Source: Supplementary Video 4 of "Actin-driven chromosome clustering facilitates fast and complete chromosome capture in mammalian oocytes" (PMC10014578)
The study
The authors film live porcine oocytes, and examine human ones, in the period between nuclear envelope breakdown (NEBD) and spindle assembly. They ask how the chromosomes are positioned in that period and which cell structures act on them.

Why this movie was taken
It follows the nuclear lamina and the chromosomes together, with and without the cytoskeleton. Porcine oocytes express EGFP-Lamin B1 (green, nuclear lamina) and H2B-mCherry (magenta, chromosomes). After a text card, the file has three parts, with one oocyte each: part I is treated with DMSO (control); parts II and III with nocodazole (depolymerizes microtubules) plus cytochalasin D (depolymerizes actin). Labels give the treatment. An arrowhead marks a lamina area of interest to the authors. Each image is a projection of six confocal sections, 3 µm apart. The clock is hours:minutes, with 00:00 at NEBD; the last frame reads 05:00. The frame interval is not stated. Scale bar 10 µm.

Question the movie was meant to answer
What do the nuclear lamina and the chromosomes do after NEBD, and does this differ when microtubules and F-actin are both removed?

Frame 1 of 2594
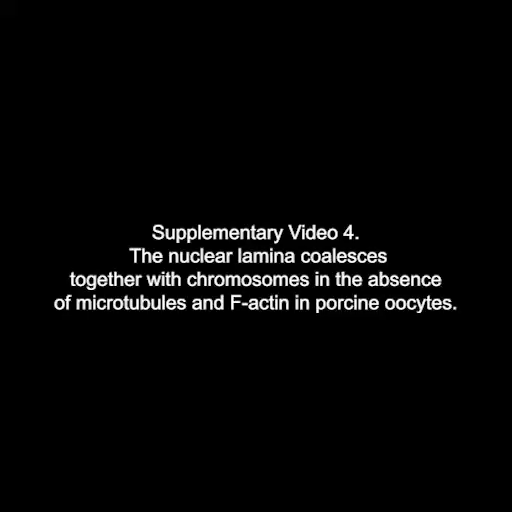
A fully grown pig oocyte arrests in prophase I with its paired homologous chromosomes, the bivalents, inside a very large nucleus, the germinal vesicle. Beneath the nuclear membrane lies the lamina, a meshwork of intermediate-filament proteins that includes lamin B1 and is linked to the membrane and chromatin. When meiosis resumes, CDK1 and other kinases phosphorylate lamins and pore proteins, and the envelope breaks down. In other cells this disperses most of the lamina, while the oocyte must still gather chromosomes scattered through a large volume so that a spindle, built without centrosomes in mammalian oocytes, can capture them all. Chromosomes left behind risk aneuploidy. In starfish oocytes, a contracting F-actin network collects them; microtubules are the other obvious candidate.

The experiment removes both with nocodazole and cytochalasin D, then uses EGFP-Lamin B1 and H2B-mCherry to ask whether lamina and chromosomes still move, and whether they move together. A common inward movement would suggest physical coupling or a shared force, though labels alone could not separate these.

No oocyte is visible yet: the opening frame is a text card stating the authors' conclusion, that lamina and chromosomes coalesce without either polymer. It gives no evidence of the cell's state, so that claim remains to be checked against the control and treated oocytes.

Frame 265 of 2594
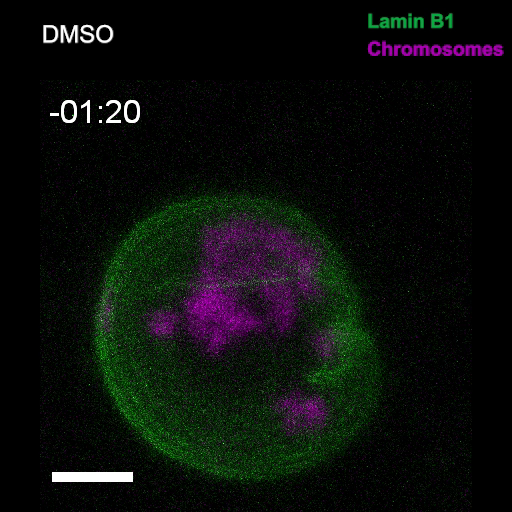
The control oocyte is still in prophase, 80 minutes before NEBD, with its germinal vesicle enclosed. Lamin B1 forms a continuous rim around a nucleus roughly 35 µm across, so the lamina is probably still largely polymerized, although a projection could hide small gaps. On one side the lamina bends inward as a notch, and a thin line of lamin B1 crosses the nucleus, probably a fold in the sheet. This suggests a slack envelope, or one pushed by the cytoskeleton, which is intact here.

H2B marks chromatin in soft-edged, unequal patches, as expected before bivalents fully condense. One large territory lies apart from several smaller clumps, including one at the rim and one beside the notch. These peripheral clumps may be tethered to the lamina, but overlap in a projection does not prove contact. This scatter is the gathering problem the oocyte faces, and the starting point for judging later movement.

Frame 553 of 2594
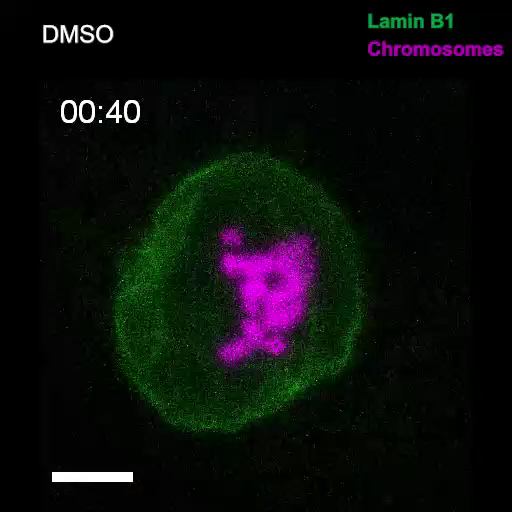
The control oocyte gathers its chromosomes after NEBD while keeping much of its lamina. It starts with an advantage: by NEBD the nucleus has become rounder and the bivalents have condensed, but about 80% of the visible H2B signal already lies in one territory, part of it ringed around a dimmer centre that is probably the nucleolus. After NEBD, lamin B1 persists as a shell, so permeabilization does not require the lamina to disperse. The shell wrinkles by 00:10 and narrows from about 40 µm across to 32 by 35 by 00:40, as expected if the envelope loses tension when its barrier fails, or is pulled or pushed inward.

The main territory draws in first, from about 18 µm across at NEBD to 14 by 10 at 00:10, off to one side. By 00:30 it lies near the middle and most outlying clumps, which were near the lamina at 00:20, are reaching it; by 00:40 all visible chromatin forms one cluster, although six sections may miss stragglers. The gap between cluster and main lamina shell argues against simple sweeping by the rim; unseen membrane or lamina links, actin or microtubules could pull the chromosomes. This control cannot distinguish them.

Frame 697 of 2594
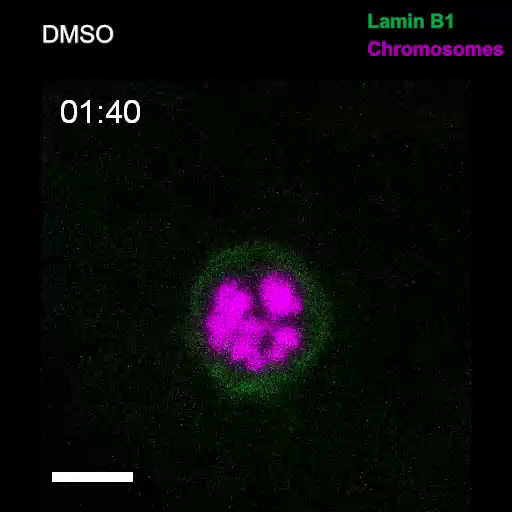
The control oocyte compacts its chromosomes first and collapses its lamina second. From 00:40 to 01:10 the loose cluster draws in its outlying clumps and tightens from about 13 by 17 µm to 11-12 µm, while the lamin B1 shell narrows only modestly. The shell then shrinks quickly, from roughly 27 by 30 µm at 01:10 to 17 by 19 µm at 01:40, closing around the chromosomes. This order again argues against the outer rim sweeping them together, although inward lamina folds at 00:50-01:00 approach the cluster and might contribute.

At 01:30 the lamina has two opposed pointed ends, gone by 01:40, suggesting uneven tension or buckling. Lamin B1 dims although its area falls by about two-thirds, so some has probably dispersed; bleaching could contribute.

By 01:40 the chromosomes part into lumps separated by gaps. Compaction has ended, and they are probably individualizing or being spread by early spindle microtubules, which are unlabelled here.

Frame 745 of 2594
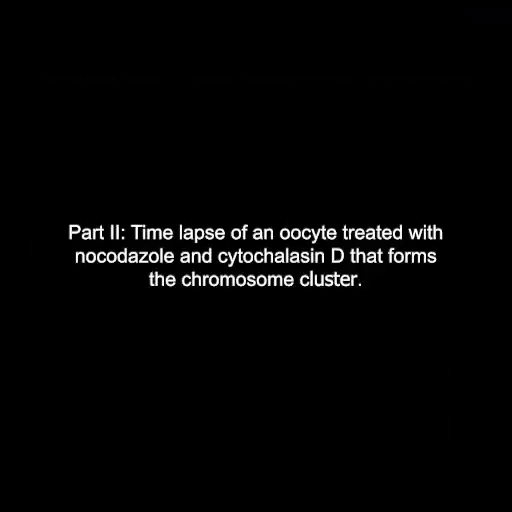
The control oocyte finishes its sequence by breaking up the lamina just as its chromosomes begin to spread. Between 01:40 and 01:50 the lamin B1 shell, still nearly closed, becomes a few faint patches beside the chromosomes. The remaining meshwork has probably depolymerized or torn apart, though pieces could also lie outside the imaged sections. The chromosome group widens slightly, from about 12 to nearly 14 µm, and its lumps separate further around central gaps. Pigs have 19 bivalents, so each lump probably still holds several. This loosening supports individualization or early spindle forces, but the spindle is unlabelled and the control ends here. The lamina therefore outlasts gathering by over an hour, long enough to confine the chromosomes until a spindle could take over, if that is its role.

The title card now introduces an oocyte without microtubules or F-actin, "that forms the chromosome cluster". This wording suggests clustering may not always succeed under treatment, and one selected oocyte cannot show how often it does.

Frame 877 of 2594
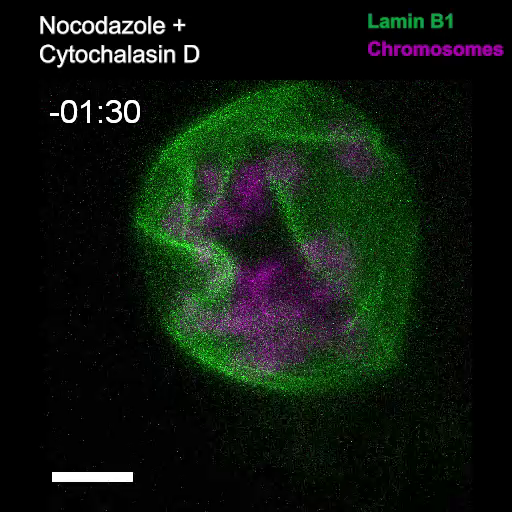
The oocyte treated with nocodazole and cytochalasin D is also in prophase, 90 minutes before NEBD, and begins with the same gathering problem as the control. Its germinal vesicle is similar in size, roughly 35 by 38 µm, with a continuous lamin B1 rim. H2B marks uncondensed chromatin in one large, soft-edged territory and several separate clumps, some near the rim and others beside lamina folds, so it is not clustered in advance.

The lamina is strongly folded, with a deep notch on one side and several lines crossing the nucleus. If the drugs are already acting, these folds do not need continued pushing by microtubules or F-actin, which favours the slack-envelope explanation offered for the control's milder notch. They could still have formed before treatment, since its timing is not given and neither polymer is labelled. Several clumps overlap lamin B1, which could allow tethering, but the projection cannot establish contact.

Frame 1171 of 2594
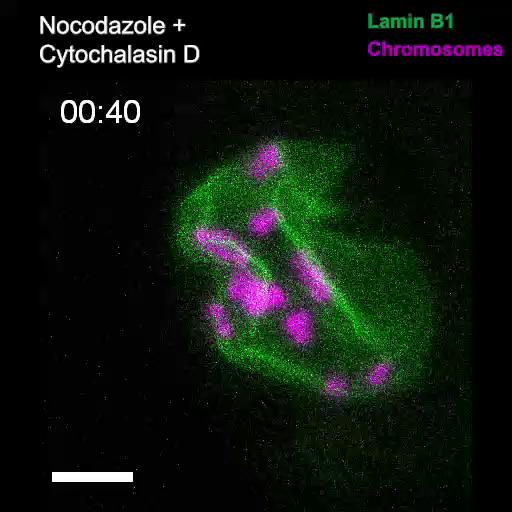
The drugged oocyte condenses its chromosomes and begins to collapse its lamina, but has not yet gathered the chromosomes. The diffuse chromatin starts to break up 10 minutes before NEBD and by 00:00 forms about a dozen separate clumps, which brighten and sharpen by 00:20, so compaction does not depend on the cytoskeleton if the drugs have worked. The lamin B1 shell keeps its size up to NEBD, then loses about 30% of its outline area by 00:20 as it buckles on one side, and changes little more by 00:40. This timing favours loss of nuclear volume or tension when the barrier fails over cytoskeletal pushing.

At 00:40 the control had a single cluster. Here about eight clumps still span about 33 µm, so microtubules or actin may speed gathering, though the control began with most of its chromatin in one territory, and one oocyte each cannot exclude ordinary variation. Several clumps lie at the rim, and two are stretched along persistent lamina folds. That alignment strengthens the case for chromosome-lamina attachment and suggests that lamina shrinkage could carry chromosomes inward, although projection overlap still limits the claim.

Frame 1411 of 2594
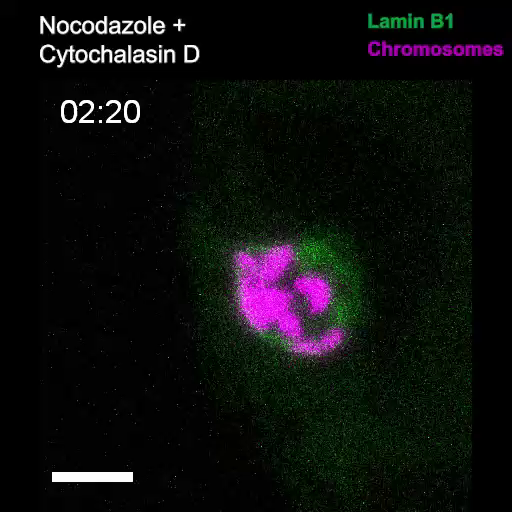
The drugged oocyte now draws its scattered chromosomes into a loose cluster as its lamina collapses, so both movements can occur without microtubules and F-actin, if the drugs worked. The lamin B1 shell shrinks slowly from about 32 to 30 µm across by 01:10, then faster, to 25 µm at 01:40 and about 16 µm at 02:20. The chromosome spread falls with it, from about 33 µm at 00:40 to 32 at 01:10, 27 at 01:40 and 17 at 02:20.

The outermost clumps stay on the rim as it moves in, and neighbours largely keep their arrangement until they meet, which strengthens the case for attachment or for a shrinking shell carrying them. The control instead gathered chromosomes before its main collapse, so intact cytoskeleton may add a faster, rim-independent route. What shrinks the shell is unresolved: retracting membranes or contraction of the lamina itself are guesses.

The lamina folds disappear as slack is taken up, and the fold-aligned clump shortens, perhaps released from tension. Lamin B1 fades despite the smaller area while the surrounding cytoplasm has become brighter than before NEBD, so at least part of the lamin has probably dispersed into it rather than simply bleached.

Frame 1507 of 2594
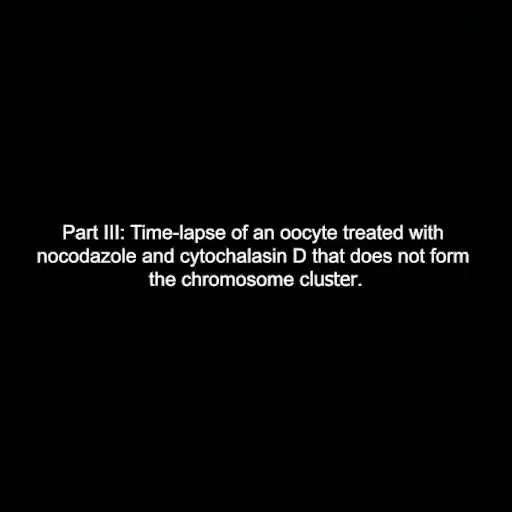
The drugged oocyte completes gathering: its chromosomes close into one dense mass, and the last open lamina shrinks to a remnant. The curved clump on the rim swings inward by 02:30, as its side of the lamin B1 shell retracts. By 02:40 the gaps have closed and the group has tightened from about 17 to 13 µm along its longest axis, then it stays nearly constant to 02:50. The control reached a similar size by 01:10, so without the cytoskeleton gathering is slower here but no less compact. The rim clump's inward path further supports carriage by the lamina.

Lamin B1 ends as a faint cap on one side, probably a dispersing remnant, though bright H2B could hide lamina over the chromosomes. The chromosomes do not part as the control's did, as expected without spindle microtubules, but filming stops soon after.

The next card announces a treated oocyte that does not cluster, so the cytoskeleton may make gathering more reliable. That oocyte can show whether its lamina fails to collapse or collapses without its chromosomes.

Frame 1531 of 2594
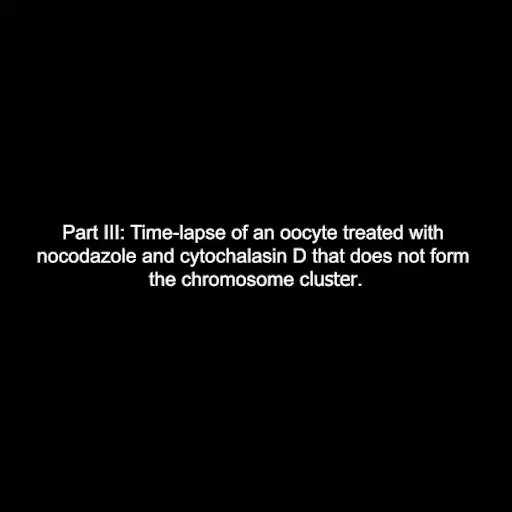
No oocyte is in view yet; the title card for the third oocyte simply continues, so nothing new is shown about the lamina or the chromosomes. The card's statement that this oocyte forms no cluster remains the authors' claim until its chromosomes can be followed.

To the two possibilities already raised, a lamina that fails to collapse or one that collapses without its chromosomes, a third can be added: the lamina might tear or depolymerize too early to carry chromosomes inward. Because the clock runs to 05:00, well past the 02:40 at which the previous drugged oocyte finished gathering, this recording should help separate real failure from mere delay.

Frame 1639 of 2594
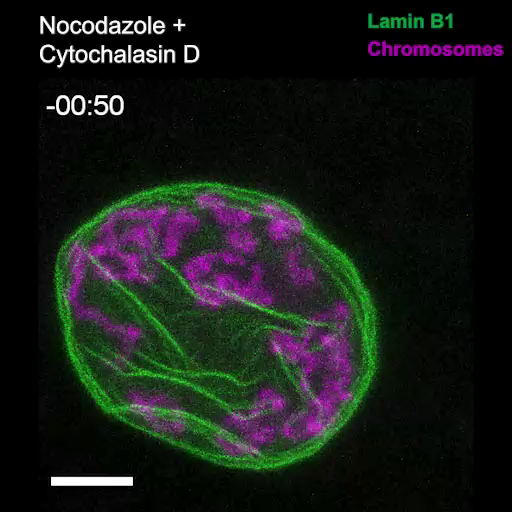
The third oocyte, also treated with nocodazole and cytochalasin D, is still in prophase 50 minutes before NEBD, and its lamina looks intact. Lamin B1 forms a continuous rim around an oval germinal vesicle about 35 by 43 µm, close in size to the previous drugged oocyte, so there is no obvious early tear to explain a later failure. Several long lamina folds cross the nucleus. Both drugged oocytes are heavily folded, so slack alone probably does not decide whether gathering succeeds.

H2B marks textured, partly thread-like chromatin that is probably condensing. It lies in many patches around much of the periphery and along the folds, leaving a broad central region nearly empty. Patches that follow the folds are again compatible with lamina attachment, though overlap in projection cannot prove it. The chromatin spans almost the whole nucleus and may be more dispersed than in the previous drugged oocyte, so a harder starting arrangement could contribute to failure, as well as anything the lamina does after NEBD.

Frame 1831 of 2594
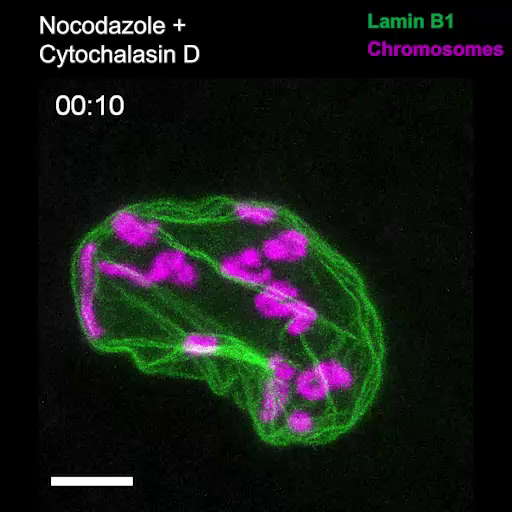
The drugged oocyte condenses its bivalents and then, just after NEBD, its nucleus caves in on one side. By 10 minutes before NEBD the thread-like chromatin has resolved into rods, loops and rings, and by 00:10 it forms roughly a dozen compact clumps. The lamin B1 outline is still full and round at 00:00; within the next 10 minutes it loses about a quarter of its area and one flank buckles deeply inward. It remains a wrinkled, largely continuous shell, so early tearing or dispersal looks less likely. With both polymers depolymerized, deflation as the barrier fails is the simplest explanation, and the timing fits, because the other drugged nucleus also kept its size until NEBD.

A clump on the collapsing flank apparently moves in with it by about 10 µm, staying over the lamina, while another lies as a straight bar along the rim and others still follow a fold. This suggests attachment, so failure probably does not begin with lost lamina contact. Gathering has not started: the chromosomes still span over 30 µm, and uneven collapse may carry them in different directions.

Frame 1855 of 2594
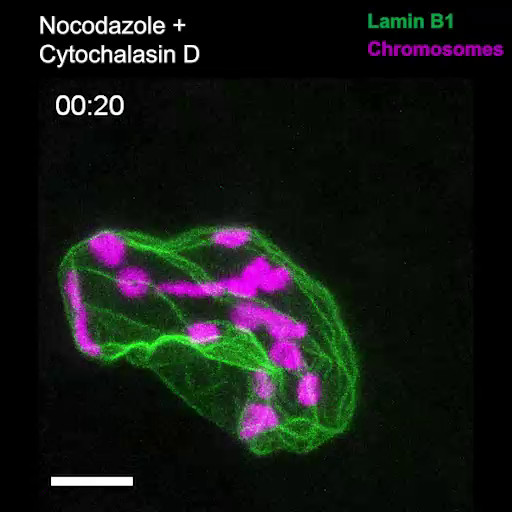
The drugged oocyte's lamina keeps collapsing unevenly, bringing its opposite walls together across the waist while barely shortening the nucleus. Between 00:10 and 00:20 a clump on the indented flank moves in with the lamin B1 crest beneath it, and its distance from the clump on the facing rim falls from about 17 to 12 µm. This again supports carriage by the lamina. Lengthwise, however, the chromosomes still span over 30 µm, and the straight bar stays on its rim at one end. Inner clumps now form an uneven row along the bent nucleus; one is drawn into a thin bar, perhaps under tension from a fold.

The indentation is less empty than its bright crest implied: a thin lamin B1 sheet with a nearly straight edge spans it, probably lamina pulled taut or folded over. Lamina therefore still encloses much of the nucleus. At 00:20 the previous drugged oocyte was also scattered, so failure is not yet established.

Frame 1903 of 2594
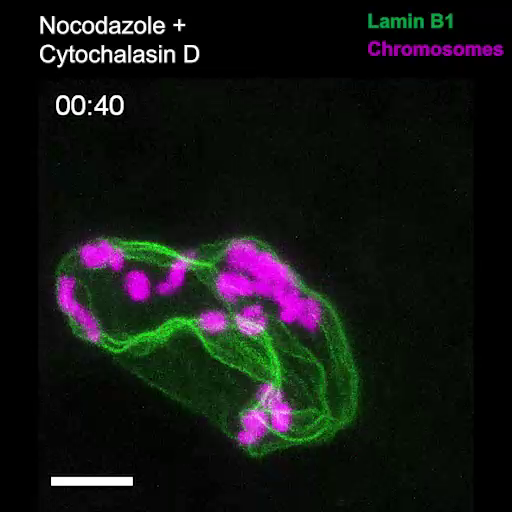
The drugged oocyte now gathers its chromosomes locally, into separate groups, as its folded lamina divides the nucleus into lobes. Between 00:30 and 00:40 the inner clumps join the rim clump in one large mass against the convex flank, while at one end a lone clump moves about 5 µm to meet two others. Other clumps stay at the opposite end, so the chromosomes still span over 30 µm.

The lamin B1 walls at the waist close from roughly 11 to 7 µm, yet the nucleus hardly shortens. If the lamina carries chromosomes, this uneven collapse would bring together only those on nearby walls, and the narrowing waist could obstruct the rest. The thin inner bar shortens and parts from the large mass, ending beside a lamina fold, which fits release from tension, though it may be a separate bivalent. The previous drugged oocyte was also scattered at 00:40, so this may still be delay.

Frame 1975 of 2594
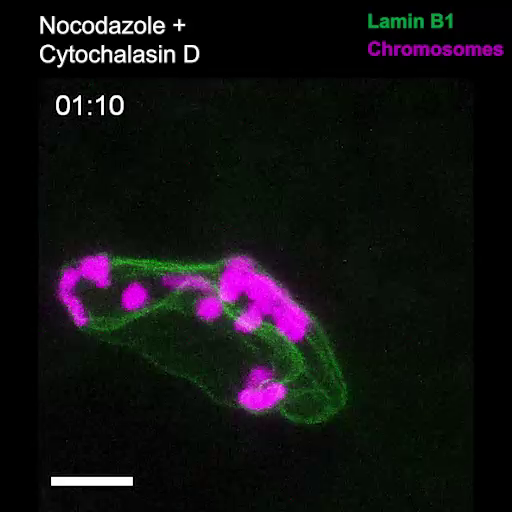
The drugged oocyte consolidates its chromosomes into separate groups as the lamina pinches the nucleus between them, a configuration that could turn delay into failure. At the waist, the gap between the lamin B1 walls narrows from about 7 µm at 00:40 to under 2 µm at 01:10, mostly after 00:50, while the nucleus shortens only slightly. A crest clump moves inward with the wall and a neighbour meets the large central mass, again fitting carriage by the lamina. At one end, three clumps tighten and shift inward by 3-4 µm; at the other, the rim bar meets its neighbour. The chromosomes still span about 32 µm, like the previous drugged oocyte at 01:10.

The inner bar realigns and elongates along the lamina by 01:00, then curves over the crest, so my earlier reading of its shortening as release from tension looks doubtful.

Lamin B1 dims steadily rather than in one step, and the loss speeds up, from roughly 15% to 30% per 10 minutes. The cytoplasm has meanwhile become slightly brighter than before NEBD, which favours dispersal over bleaching alone. A weakening lamina may soon lose its ability to pull the groups together.

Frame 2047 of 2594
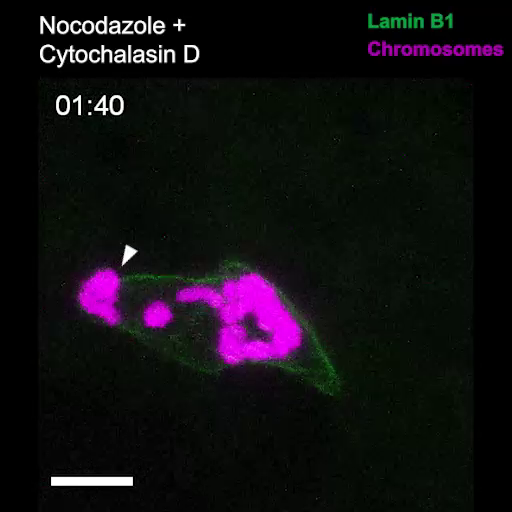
The drugged oocyte narrows to two main chromosome groups with a lone clump between them, because one end is drawn in while the other hardly approaches. By 01:20 the clumps at one end lie as two bodies on the lamina; they shift inward with their side wall and touch the central mass by 01:30, closing into a ring with it by 01:40 and leaving an empty, pointed lamina tip. At the opposite end, the rim clumps fold into one compact group that moves inward only 2-3 µm, in step with the lone clump.

The indented lamin B1 wall largely fades by 01:30, probably by dispersing or unfolding, so the pinched waist now looks less likely than I suggested to be the lasting barrier. Instead, a weakening lamina may no longer transmit enough pull: the lamin B1 signal falls by about two-thirds over this half hour. Along the arrowhead side, several lamin B1 lines become one thin, straight strand ending at the outlying group, whose outer face shows no clear lamina. The strand may be taut and close to breaking, although bright H2B could hide lamina there.

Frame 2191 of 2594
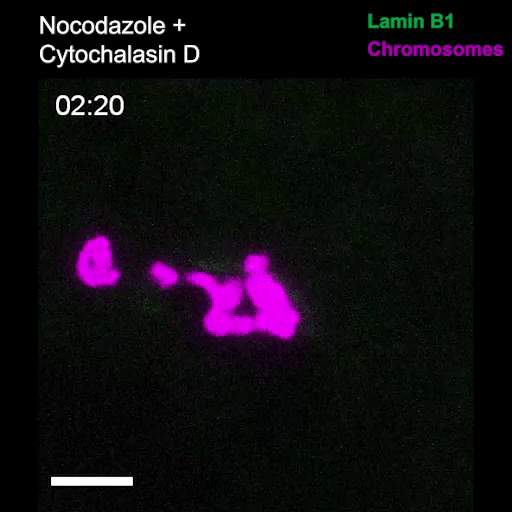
The drugged oocyte loses its lamina before gathering is complete, leaving the outlying chromosomes stranded. Between 01:40 and 01:50 the straight lamin B1 strand bows and its end no longer meets the outlying group, as expected if a taut sheet tore or let go, though local depolymerization could look the same. The freed edge then draws back to the lone clump, and the empty tip at the other end retracts onto the central mass. The lamina can thus still shorten, but now without the outlying group.

A second link may last a little longer. The opposite lamina edge still reaches toward a tail of the outlying group at 01:50 and 02:00, and the gap to the lone clump briefly narrows from about 3 to 2 µm. By 02:10 that edge is a detached scrap and the gap reopens, to about 4 µm at 02:20, when the group has rounded up and lamin B1 has nearly vanished. The lone clump meanwhile edges closer to the central mass.

The overall span stops falling when the strand parts: it stays near 28 µm from 01:40 to 02:20, whereas the previous drugged oocyte had reached 17 µm by then. Lost coupling now explains this failure better than an obstructing waist.

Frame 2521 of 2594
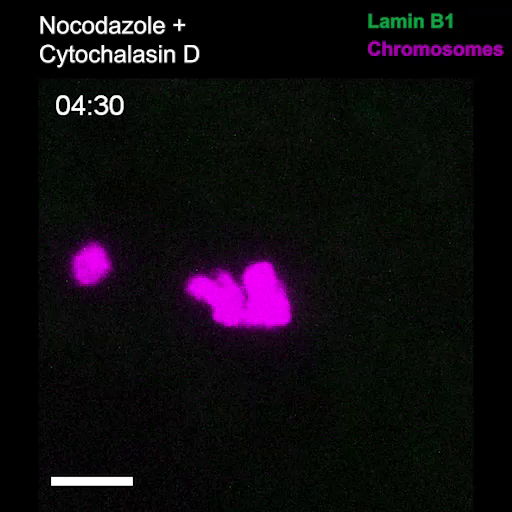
The drugged oocyte tightens its chromosomes locally but does not recover the outlying group, so this is lasting failure rather than delay: at 04:30 it is nearly two hours past the time the other drugged oocyte finished gathering. The lone clump, only about 1 µm from the central mass at 02:20, joins it by 03:30. The mass then shortens and fills its central gap, going from about 18 µm long, counting the lone clump, to 13 µm. The outlying group rounds into a compact ball but stays in place, leaving about 9 µm of cytoplasm between the two.

Lamin B1 is barely detectable after 02:40, so this late, slow tightening probably does not need a lamina shell. Sticky chromosome surfaces or residual, unseen membrane could pull neighbours together over short distances. The lamina's contribution would then be the long-range step, which ended here before the outlying group came within reach. The other drugged oocyte's final compaction may likewise owe less to the lamina than I implied.

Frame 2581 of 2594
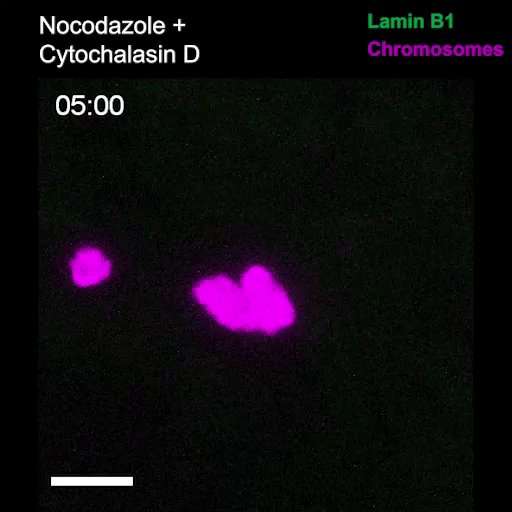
The drugged oocyte ends with two separate chromosome groups, and the only movement left is within the larger one. Between 04:30 and 04:50 the clefts in the central mass fill in as its side arm draws closer, then its shape holds to 05:00. The outlying ball stays compact and still. The space between them grows slightly, from about 9 to 10 µm, because the mass shortens on its near side. With lamin B1 undetectable, this fits short-range adhesion between chromosome surfaces, which cannot bridge such a distance.

Across the three oocytes, lamina and chromosomes can move inward together without microtubules and F-actin, if the drugs worked, but gathering was slower in one treated oocyte and incomplete in the other. The lamina is therefore a plausible carrier, with the cytoskeleton adding speed and reliability. One oocyte per outcome cannot give a failure rate, and co-movement cannot show what generates the force. If microtubules were available, a spindle forming around the main mass might miss the outlying group, risking aneuploidy.

